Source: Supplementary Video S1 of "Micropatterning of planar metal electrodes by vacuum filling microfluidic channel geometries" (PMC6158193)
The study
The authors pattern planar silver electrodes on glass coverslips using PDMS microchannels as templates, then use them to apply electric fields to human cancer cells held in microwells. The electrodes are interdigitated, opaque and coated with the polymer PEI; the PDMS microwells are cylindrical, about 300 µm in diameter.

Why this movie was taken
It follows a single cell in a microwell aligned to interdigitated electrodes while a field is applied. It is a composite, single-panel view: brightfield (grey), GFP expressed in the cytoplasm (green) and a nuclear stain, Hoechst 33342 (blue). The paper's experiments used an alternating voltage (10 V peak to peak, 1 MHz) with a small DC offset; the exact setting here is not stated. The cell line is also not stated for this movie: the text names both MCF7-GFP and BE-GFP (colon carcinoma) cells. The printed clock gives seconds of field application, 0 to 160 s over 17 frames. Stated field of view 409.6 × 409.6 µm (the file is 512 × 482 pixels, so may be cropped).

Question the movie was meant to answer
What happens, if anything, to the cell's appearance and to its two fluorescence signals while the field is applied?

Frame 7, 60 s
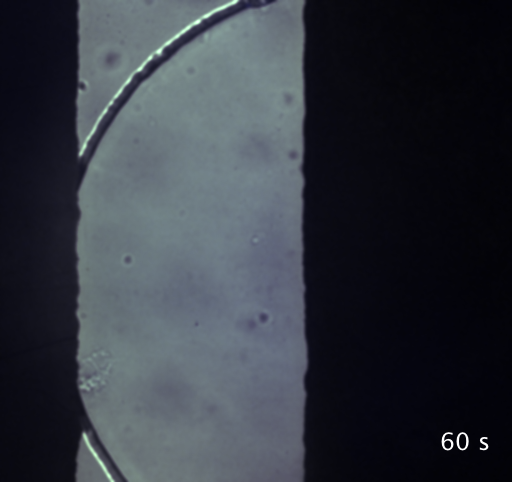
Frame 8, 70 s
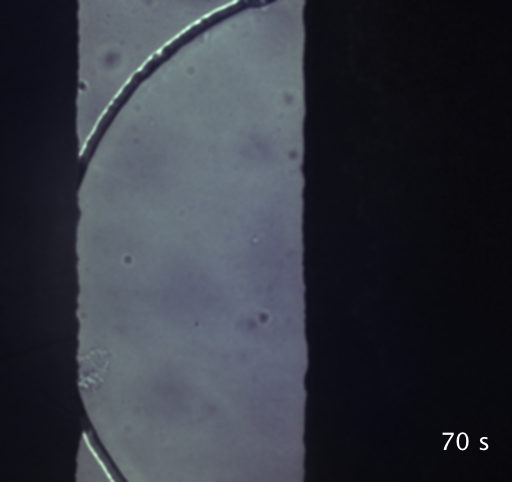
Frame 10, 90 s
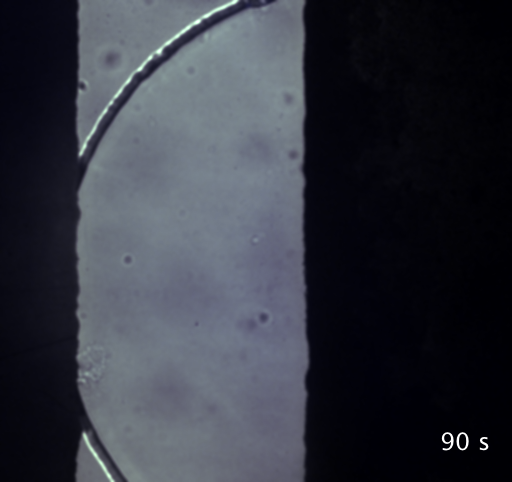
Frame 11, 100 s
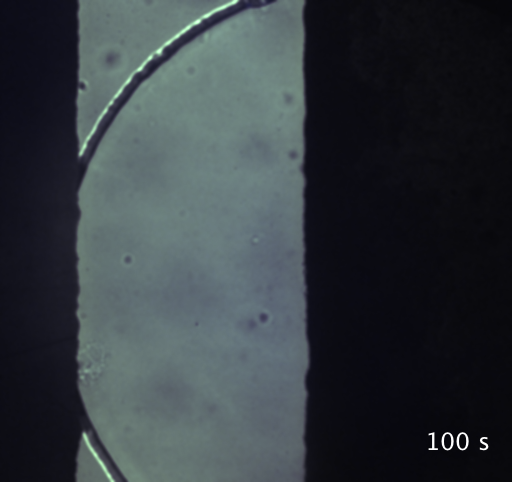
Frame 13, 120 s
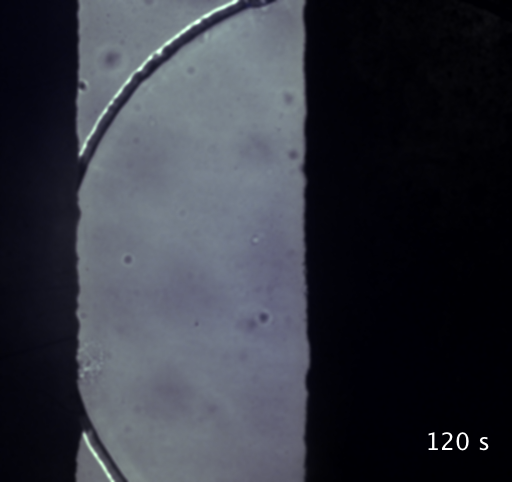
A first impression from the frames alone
Only the opposite electrode loses metal, and the retreat slows late. Seen: the edge of the electrode away from the cell draws back by up to about 1 µm, mostly from 60 to 120 s, and patches begin to transmit light; the electrode beside the cell does not visibly change. Known: silver dissolves at an anode, and symmetric 1 MHz AC should not favour one electrode. Inference: a net DC current flows, which makes the cell's electrode the cathode, where hydroxide would form. That makes alkaline lysis a direct rival to electroporation as the cause of death.

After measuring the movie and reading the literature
Only the electrode opposite the cell corrodes
In one movie of one cell, the silver electrode across the gap darkens while the cell is being destroyed and later loses about a micrometre of its edge, while the visible wet edge beside the cell does not change, which suggests that a one-way current was flowing, though no current was recorded.

What could not be tested comes first. There is one movie, one well and one electrode pair, with no current record, no polarity reversal, no stated voltage and no pH measurement. The loss of metal is seen; its cause is inferred.

What is seen. The edge of the electrode opposite the cell recedes by a median 1.17 µm (1.34 with the smallest drift correction) and by nearly 2 µm at its most affected part. It moves by more than 0.3 µm in 455 of 470 rows; the wet edge beside the cell does so in 0 of 170. About 89% of the retreat falls between 60 and 120 s, then it nearly stops. Simulated defocus, gain change and loss of glow do not reproduce it, and imposed shifts are recovered. The first reader was right and slightly cautious on size.

The reader missed an earlier change. A glow on the opposite electrode beside the gap loses 56% of its brightness by 20 s under three different scalings, while the wet strip of the near electrode is constant in all 17 frames. From 70 s, in the upper half only, a faint bright band moves outward and fades. In one corner the well wall becomes visible through the metal at the predicted radius, so light really passes there.

What it suggests. One-sided darkening followed by thinning and edge loss is what a silver anode should do in chloride buffer. Only a sliver of the near electrode is wet, so symmetric AC damage should have shown there first. A net direct current is the best explanation (about 80%), consistent with the offset the paper used in this series. Lift-off is the main rival for the patches.

Cause of death. The evidence is mixed and leans against a strong claim. At 10 s the cell's green and blue signals have already fallen to about half and a third, from a saturated start, while only about 12% of the darkening has happened. The edge loss comes later and equals only 1-2 mM of charge in the well. But converting 4-8% of the visible wet film would match the buffer, and cathodic alkali is known to kill cells on such chips, more so under a field. Hydroxide is a possible contributor (about 30%), not a demonstrated one.

Source and novelty. The authors name deterioration, oxidation and hydroxide lysis, and chose AC with a small offset to limit them; the one-sidedness and timing are not described in what I read. Anodic loss of silver is ordinary chemistry (similar). This is a new case of a known kind, useful as a caution. Decisive tests: reverse polarity, remove the offset, record current, add a pH dye.

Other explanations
(1) Focus, drift or display scaling: tested. Synthetic changes give at most 0.13 px and drift choice alters the result by 0.17 µm at most, against 1.17-1.34 µm. Excluded for the edge, <2%; body brightness is approximate but the darkening survives two other scalings.
(2) Lift-off or peeling without direct current: the paper saw lift-off before PEI was added. It fits the patches, but not early darkening beside the gap or smooth recession over 455 of 470 rows; about 10% alone, possibly added to oxidation. No test available.
(3) Geometry only: the right is wet and the left mostly dry. True for the electrode body; the wet left sliver and edge are unchanged (0 of 170 rows), about 5%.
(4) Rectified AC with no deliberate offset: still a net current, with accidental polarity; not separable in this movie. Fig 3b is too weak to decide: the right-hand glow is faint in 'before', visible at 0 and 0.1 V, not seen at 0.25 and 0.5 V, but the panels are scaled differently, so even the untreated panel does not show it clearly.
(5) Cell death by irreversible electroporation, the authors' view: remains leading or joint cause. Their own data show complete signal loss only above a 0.25 V offset at constant AC, which suits an electrolytic part but does not prove it; the cell losing signal before most darkening favours electroporation.

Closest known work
Nearest for the finding: PMC6158193 (opened, source): same device; deterioration, oxidation and hydroxide are stated in general. Left as new: the one-sidedness, the order (darkening, transparency, retreat) and the timing against lysis, in one movie with PEI presumably present.
Nearest for the rival cause of death: PMC4677314 (opened): alkaline zones at cathodes of electroporation chips kill cells; fatal pH 11.5 with field, 12.5 without. Differs: pulses, transfection, no silver anode loss in the passages read.
PMC7063685 (opened): deliberate cathodic-hydroxide lysis of bacteria in separated chambers; cites 'On-chip cell lysis by local hydroxide generation' (not opened).
PMC10347207 (opened): anodic chlorination of microfabricated silver with corrosion and loss of metal layers; same kind of electrode chemistry, no cells.
PMC6523307 (opened): 20 Vpp, 1 MHz AC lyses blood cells within 7 s, frequency chosen to avoid electrolysis.
PMC3435960 (opened): single-cell electric lysis in microwells; nothing on electrode loss in the passages read.
PMC2547731 (abstract only): silver anode gives Ag+, platinum cathode gives hydroxide.
PMC6978802 (abstract only): optical tracking of silver dissolution in nitrate.

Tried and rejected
Retreat as drift, defocus, gain or loss of glow: rejected. Patches as reflection only: rejected where the well wall shows through the metal at the predicted radius. Whether the first glow is transmitted or reflected light: undecided. Reading polarity from GFP spread or debris: no clean direction; debris moves about 10 px left and 4-10 px up, which does not separate electrophoresis, dielectrophoresis and collapse. A dry control on the right electrode: no pixels available. Assigning the movie's offset, or a no-offset control, from Fig 3b: not possible. Five literature searches for one-sided silver loss during cell lysis or in-situ silver anode optics found no match; this covers only the open-access titles and abstracts searched.

